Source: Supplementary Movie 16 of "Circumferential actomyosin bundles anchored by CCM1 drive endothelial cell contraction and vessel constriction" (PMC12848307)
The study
The authors image endothelial cells, which line blood vessels, in living zebrafish embryos. They ask how the actin cytoskeleton, cell shape and cell number relate to vessel diameter. Most of the work is on the small intersegmental vessels of the trunk, mainly at 2 to 4 days post fertilisation.

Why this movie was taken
To look at endothelial actin in a larger vessel, the dorsal aorta. One channel is shown in inverted greyscale, so darker means more actin signal. The reporter is not stated for this movie; the study mostly uses EGFP-UCHD, an F-actin marker expressed in endothelial cells. No mutation or treatment is stated, and the exact age is not given. Single panel. The printed clock runs from 00h00m to 00h29m over 30 frames, about 1 min apart; the bar above it shows progress. Scale bar 20 µm. Red arrows and blue asterisks are drawn on the first frame; the available text does not explain them.

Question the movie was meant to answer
How is actin arranged in endothelial cells of the dorsal aorta, and does that arrangement change over about half an hour?

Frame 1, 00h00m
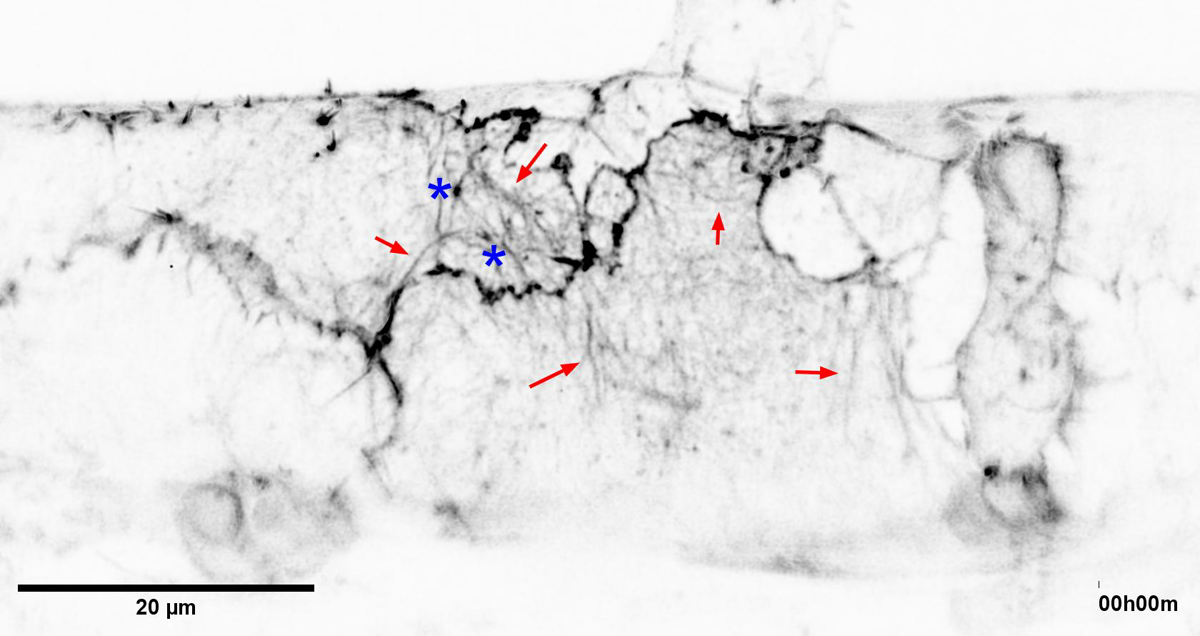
The dorsal aorta is the trunk's main artery, a tube lined by a single layer of flattened endothelial cells that carry pulsatile blood pressure. Actin serves these cells in several ways: at borders it couples to VE-cadherin junctions, beneath the membrane it forms a contractile cortex, and bundled with myosin it can bear tension. From other work, circumferential bundles can resist widening, while longitudinal ones often accompany flow alignment. The movie asks which arrangement these cells use and whether it lasts half an hour.

At this moment the cells hold their strongest actin signal (probably EGFP-UCHD) at what look like cell borders. These are scalloped and studded with dense clumps in places, suggesting uneven tension or junctions being remodelled, and short filopodia-like spikes fringe some edges. Across the broad cell faces lies a much fainter, fine meshwork, probably cortical. Within it, the arrows pick out thin bundles, probably the circumferential ones named in the movie's title. In the regions checked, faces rich in bundles are biased across the vessel's long axis, most clearly below the node (the dense meeting point of borders) and beneath the rounded pale area; strands near the asterisks slant or arch more, and the mesh between shows little preference. A compact actin focus sits beside the upper asterisk, with strands running into it. The narrow upright profile crossing the aortic wall is probably a neighbouring intersegmental vessel, superimposed by projection. One frame cannot show whether the bundles are stable or contractile.

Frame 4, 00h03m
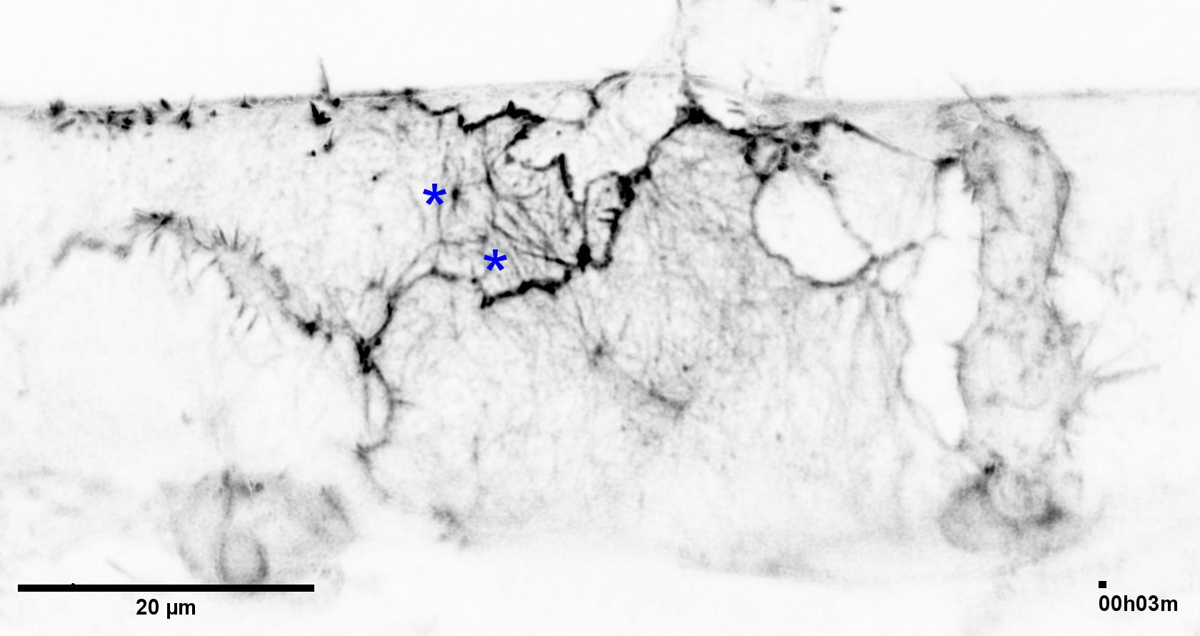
The endothelial cells are reworking their actin within minutes while keeping the overall pattern of borders. The clearest change is the border below the lower asterisk: scalloped at first, it draws into a straighter, denser band by about 1–2 min and stays that way. Rising actomyosin tension along the junction could do this, though local protrusions filling in the scallops would look similar, and myosin is not imaged.

Over the same interval, the small cell area above that border gains sharper slanting bundles, several converging on the dense node where borders meet. This suggests that the node anchors them and may transmit pull between cells. Its upper edge, initially separate clumps, becomes a more continuous, jagged actin-rich line, while the looped border beside the node reshapes and bears short spikes.

In the broad cell below, the bundle running across the vessel axis loses definition, and slanting strands leading to a small focus appear instead. Such thin bundles therefore seem short-lived or mobile, although a slight focus shift could contribute.

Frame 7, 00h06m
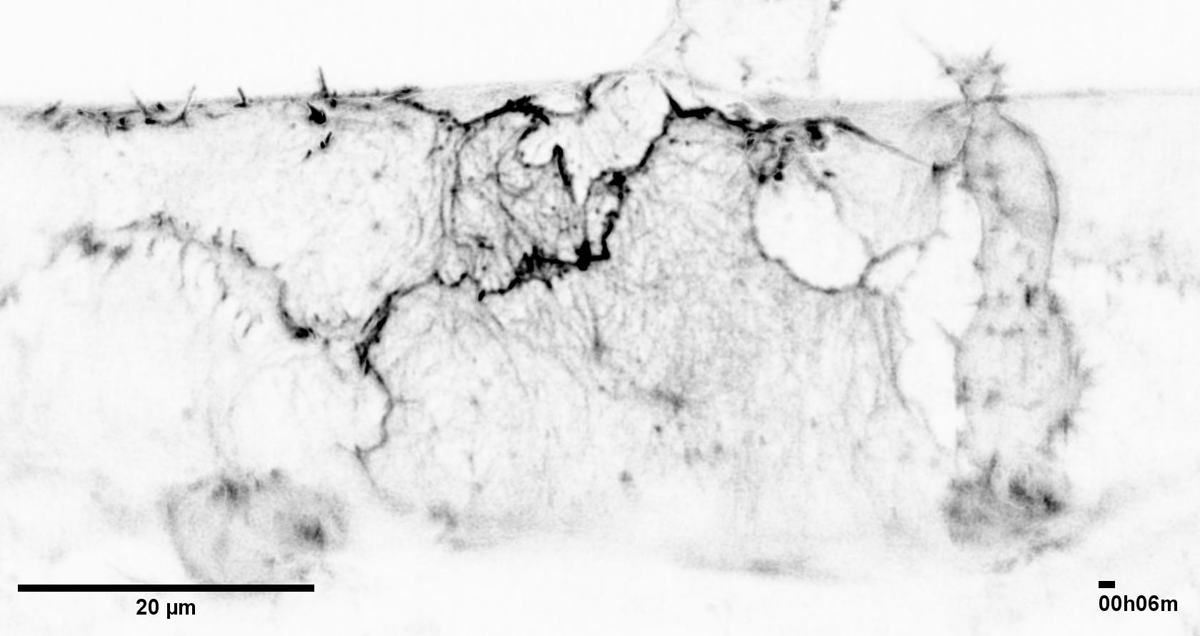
The endothelial cells now seem to push actin-rich protrusions across their junctions and then condense them. At about 4 min a dense wedge fills the angle between the straightened border and the node, then coarsens into strands and clumps by 6 min. At the upper corner a smaller triangular patch collapses into one thick line within a minute or two. In other zebrafish vessels, junction-based lamellipodia extend over a neighbour and are then pulled tight; that fits here, though junctions and myosin are not imaged. The comb of spikes beside the node also gives way to a smoother border.

In the small cell area, slanting bundles lose their focus on the node and become a curved mesh, while bundles across the vessel axis sharpen along its far side. In the broad cell, the small focus persists, so some actin structures outlast the strands around them.

The upright profile sprouts a crown of filopodia at its upper end, so it may be a sprout or motile cell rather than a settled intersegmental vessel.

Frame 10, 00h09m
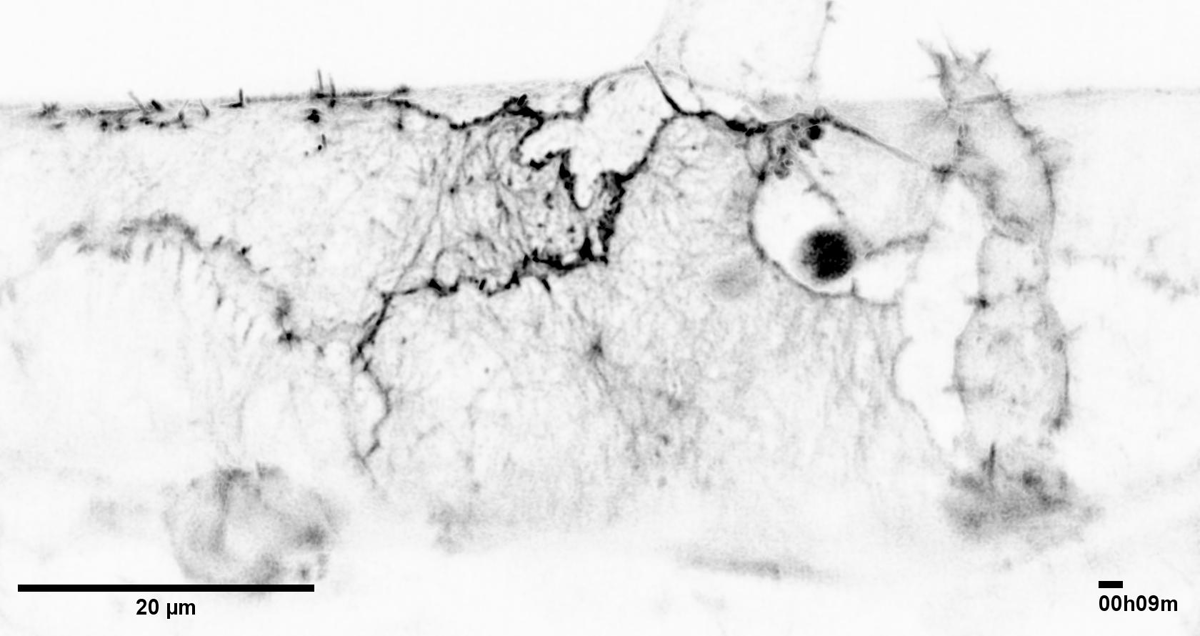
The endothelial cells keep turning their border actin over, so the straightened border was a temporary state: by 9 min it is beaded and looped again, and the node has thinned. Just above the node, a nearly empty pocket between two actin lines fills with dense mesh by about 7 min and stays filled, probably another protrusion advancing across a junction. The small cell's curved mesh loosens into slanting and transverse strands, but the focus first seen beside the upper asterisk keeps its place among them.

In the broad cell, the small focus sharpens by 7–8 min into an aster with radiating strands. Its weaker neighbour, a streak about 2 µm long at 3 min, also shortens to a compact spot, and faint strands run between the two. Actomyosin can gather filaments this way, although Arp2/3-driven asters form without myosin in HeLa cells (PMC5316839), and an adhesion site is also possible.

The upright profile broadens at its neck and reorients its filopodia, favouring a sprout or motile cell.

A dense, roughly 4 µm body appears only at 9 min, too abruptly for local actin assembly; it is probably a passing labelled cell or fragment.

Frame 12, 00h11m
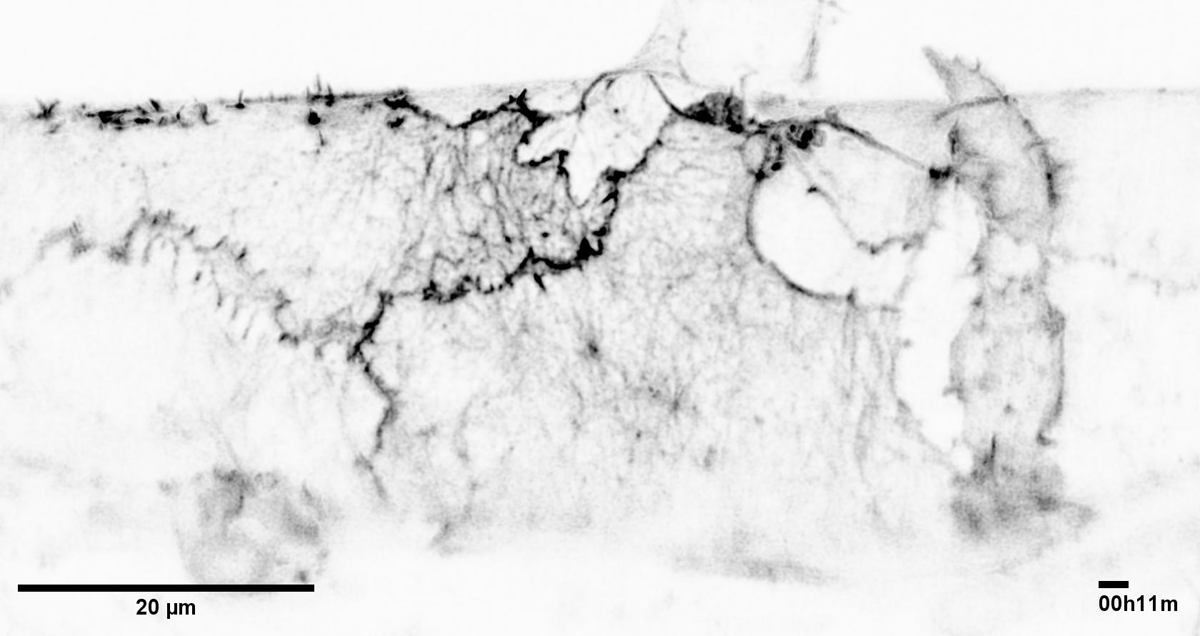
The endothelial cells start a new protrusion at the upper aortic border while older ones thin out. Just beyond the lobed pale area, a slight thickening at 9 min bulges by 10 min and spreads by 11 min into a dense fan about 4 µm across. Growth this fast fits branched actin assembly in a lamellipodium, although which cell it belongs to is unclear.

Beside the pale area's tip, the mesh that had filled the pocket opens into separate strands, while actin gathers again in a compact wedge at the node. The beaded border below loses most of its loops and becomes denser and spikier, so protrusion and condensation seem to recur.

In the broad cell, the aster is still strong at 10 min and somewhat weaker at 11 min. Its neighbour, present since the start, stands out again with its own short radiating strands, so two foci now coexist a few micrometres apart. Strands across the vessel axis become clearer below the rounded pale area.

The upright profile's filopodial crown narrows to one tapered tip. The dense body is gone by 10 min, supporting a passing cell or fragment.

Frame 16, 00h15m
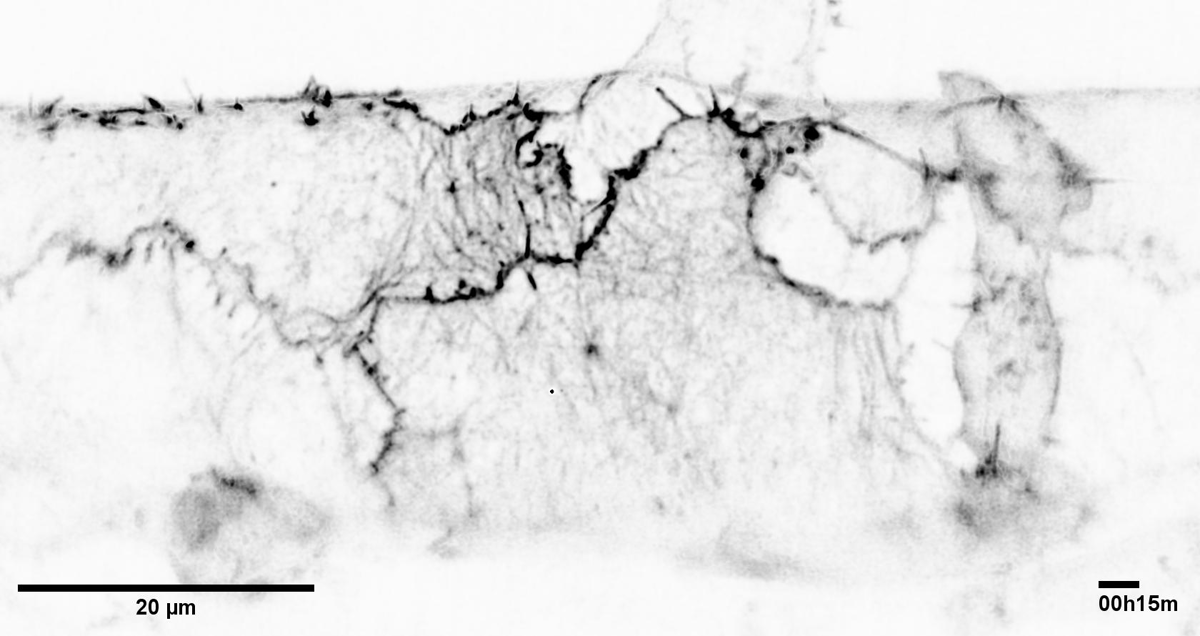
The endothelial cells complete another round of protrusion and condensation. The fan at the upper aortic border collapses by 12 min into a few dense clumps that then bear short spikes, so it lasted only a minute or two. Above the node, mesh refills the gap between strands at 12 min, then draws into one thick, straight line by 15 min as the node's wedge shrinks to a sharp corner. The border below also loses its clumps and straightens again. Repeated filling and tightening fits junction-based lamellipodia followed by contraction, though neither junctions nor myosin are labelled.

The pale area's side lobe narrows to a hooked remnant, probably as an actin-rich edge advances over it. Spikes on the lower border persist for several minutes, outlasting the fan.

In the small cell, bundles across the vessel axis become clearer, some running through the focus that has stayed near its starting place since 0 min. Both foci in the broad cell endure, though the second is fainter, and by 15 min a faint strand seems to link the first to the node. Beneath the rounded pale area, parallel bundles now run about 8 µm across the axis toward a faint focus.

The upright profile's upper part broadens sideways and extends a long, thin filopodium.

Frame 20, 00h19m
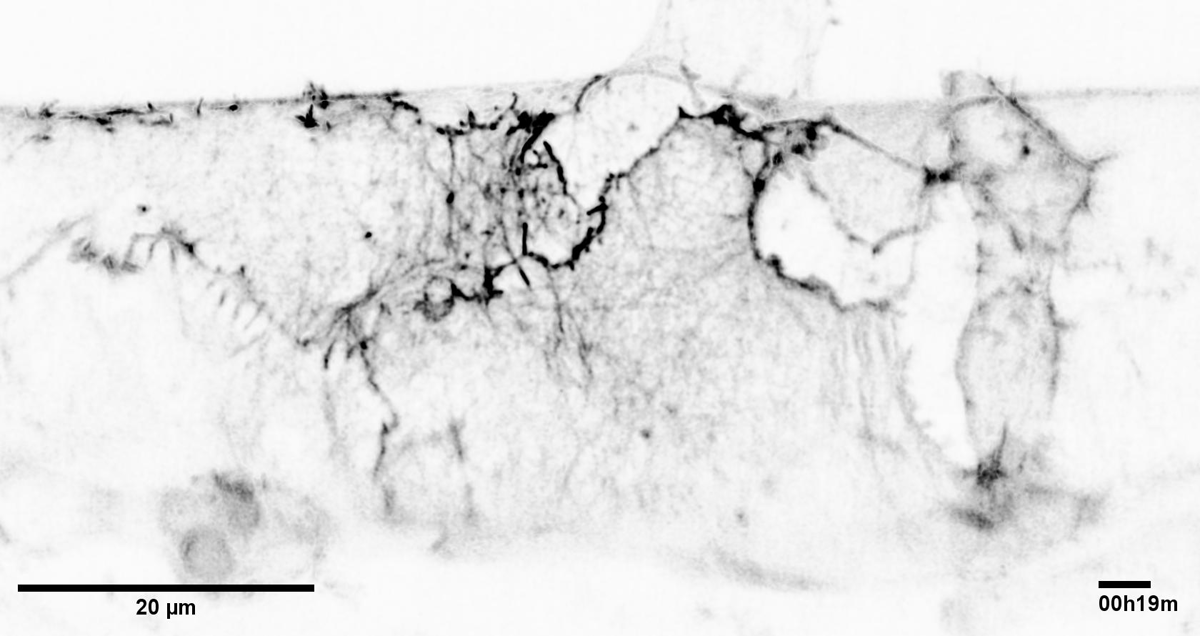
The endothelial cells loosen the border that had just straightened, so tightening again proves temporary. Its clumps turn jagged by 17 min, the smooth stretch toward the lower corner fades, and by 19 min an actin ring about 2 µm across sits on it. The ring could be a small ruffle or a junctional loop; neither membrane nor junctions are labelled. At that corner, strands running along the border gather from 16 min, then splay into spikes beyond it, as if cortical cables were re-anchoring as the border weakens.

In the broad cell, the long-lived focus joins a strand reaching toward the node at 16 min, then stretches along it by 18 min. By 19 min slanting strands fan out below the node, one passing through the focus's old place, while the weaker second focus remains. The aster therefore seems to be drawn out into bundles rather than simply lost, as pulling on its linked strands could do.

The small cell keeps its bundles across the vessel axis, and the clearest runs straight through its persistent focus, which may hold it together. The hooked remnant closes to a slit as actin thickens above it, while the pale area's far border thins. The upright profile turns angular and spiky, consistent with active motility.

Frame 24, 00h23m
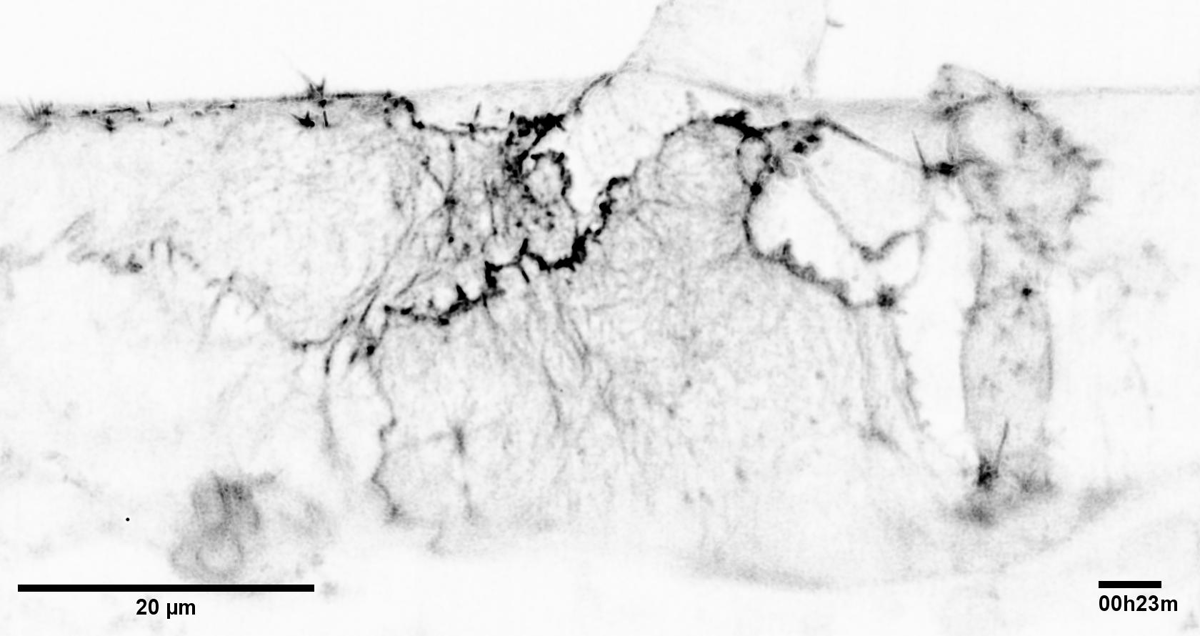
The broad endothelial cell builds a more extensive set of actin bundles while its border tightens again. The few strands below the node lengthen and multiply between 20 and 22 min into a fan, some reaching about 10 µm, steeply inclined across the vessel axis and still present at 23 min. They probably anchor at the actin-rich border and could carry circumferential load, although tension is not measured. A small aster near the cell's lower end also persists throughout.

The border's ring fills with mesh by 20 min, then condenses into a jagged, continuous band reaching toward the lower corner. That favours a brief ruffle or junction-based protrusion over a stable loop. Above the node, actin caps the open lobe and by 23 min closes it into a new ring about 2 µm wide, as the neighbouring border becomes beaded.

In the small cell, the persistent focus sharpens into an aster, with an oblique strand joining those that cross the vessel axis through it. Beneath the rounded pale area, steep bundles still run from the border to a small aster at their lower end; one has held its place since about 18 min. The upright profile exchanges its angular outline for a fringe of short spikes, so its edge remains active.

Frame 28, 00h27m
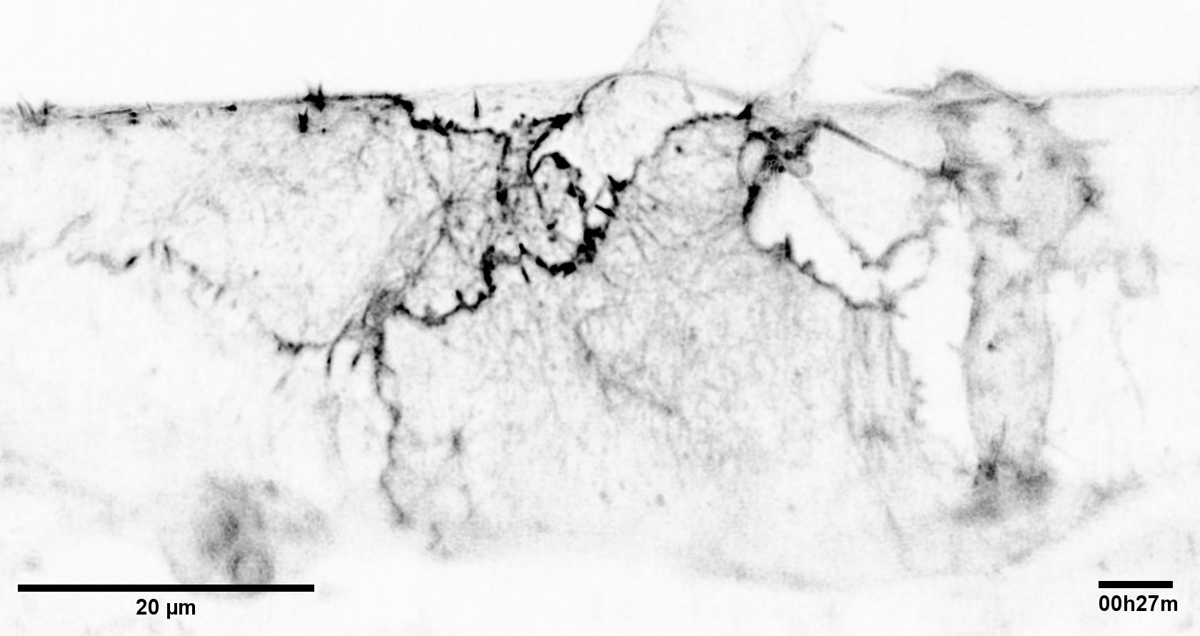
The broad endothelial cell dismantles its fan of bundles within several minutes. By 25 min the strands have thinned to one dominant bundle. At 26 min that bundle loses its clear link to the border, and by 27 min only a bent strand remains: its upper part lies near the first focus's old site, and its lower part turns toward the vessel axis to reach the second focus. Loss of anchorage at the border while the focus still holds would explain this, though tension is not measured. Shorter strands appear at 25 min, splaying from the border higher up. Beneath the rounded pale area, parallel bundles across the axis persist and look clearer, still meeting a dense aster at their lower end, so lifetimes differ locally.

The small cell's aster holds its place, and strands spread from it toward the borders, giving a crossed, hourglass-like pattern by 27 min.

Above the node, the actin ring opens at 24 min, then elongates into an oval joining the border, roughly doubling in length. This favours an expanding junctional loop or lamella edge over simple tightening. A smear over the adjoining border, seen only at 24 min, is probably another passing labelled cell.

The lower border thins, then scallops again by 27 min, while the adjoining edge of the broad cell gains actin.

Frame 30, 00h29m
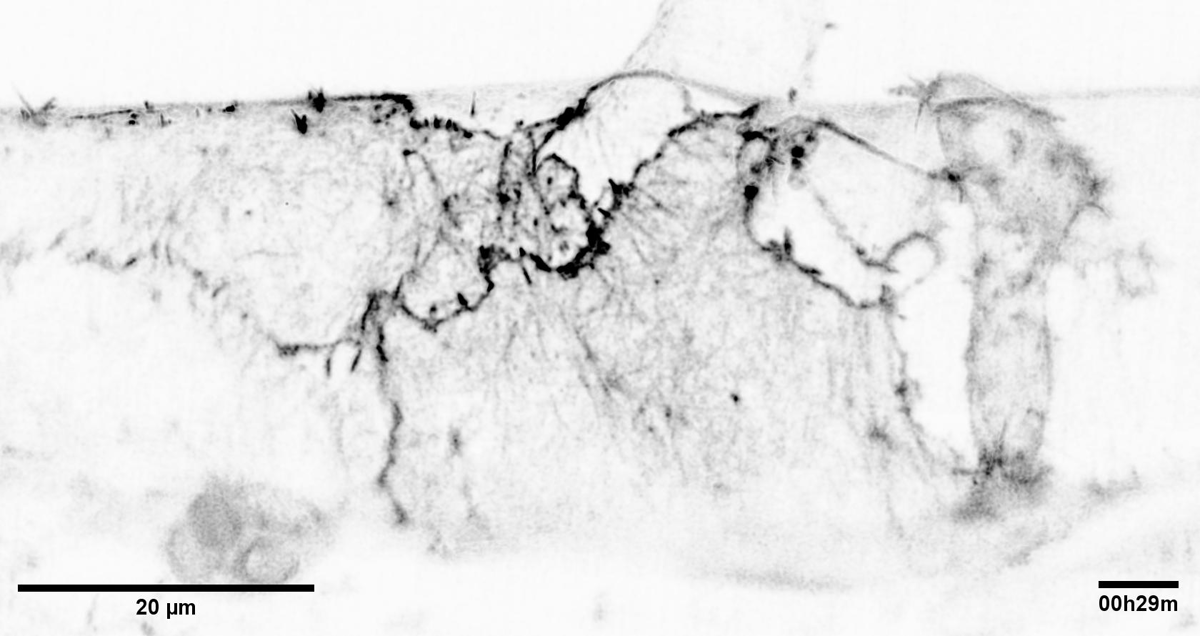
The endothelial cells end the half hour still remodelling. Above the node, the expanded actin oval first gains a dense wedge at its base by 28 min. By 29 min the oval has pinched into two connected lobes with small clumps and mesh inside. Renewed protrusion into the loop, followed by partial condensation, would explain this, though fusing junctional loops are also possible.

In the broad cell, the bent strand's link to the second focus breaks into separate clumps between 28 and 29 min, while its steeper upper part remains and finer strands splay nearby. Shorter strands from the border higher up sharpen into a comb, probably newly anchored there. The parallel bundles beneath the rounded pale area dim by 29 min but are still present, and the aster at their lower end stays dense. The small cell's aster also remains, though its radiating strands are less distinct.

Over 29 minutes, then, the broad layout of borders lasts while many individual bundles turn over within minutes. Bundles across the vessel axis nevertheless keep being present in the small cell and beneath the rounded pale area, so a circumferential arrangement can outlast many of its strands. The foci, more durable than many of the strands, may act as hubs for this renewal; whether the bundles restrain diameter is untested by this movie.

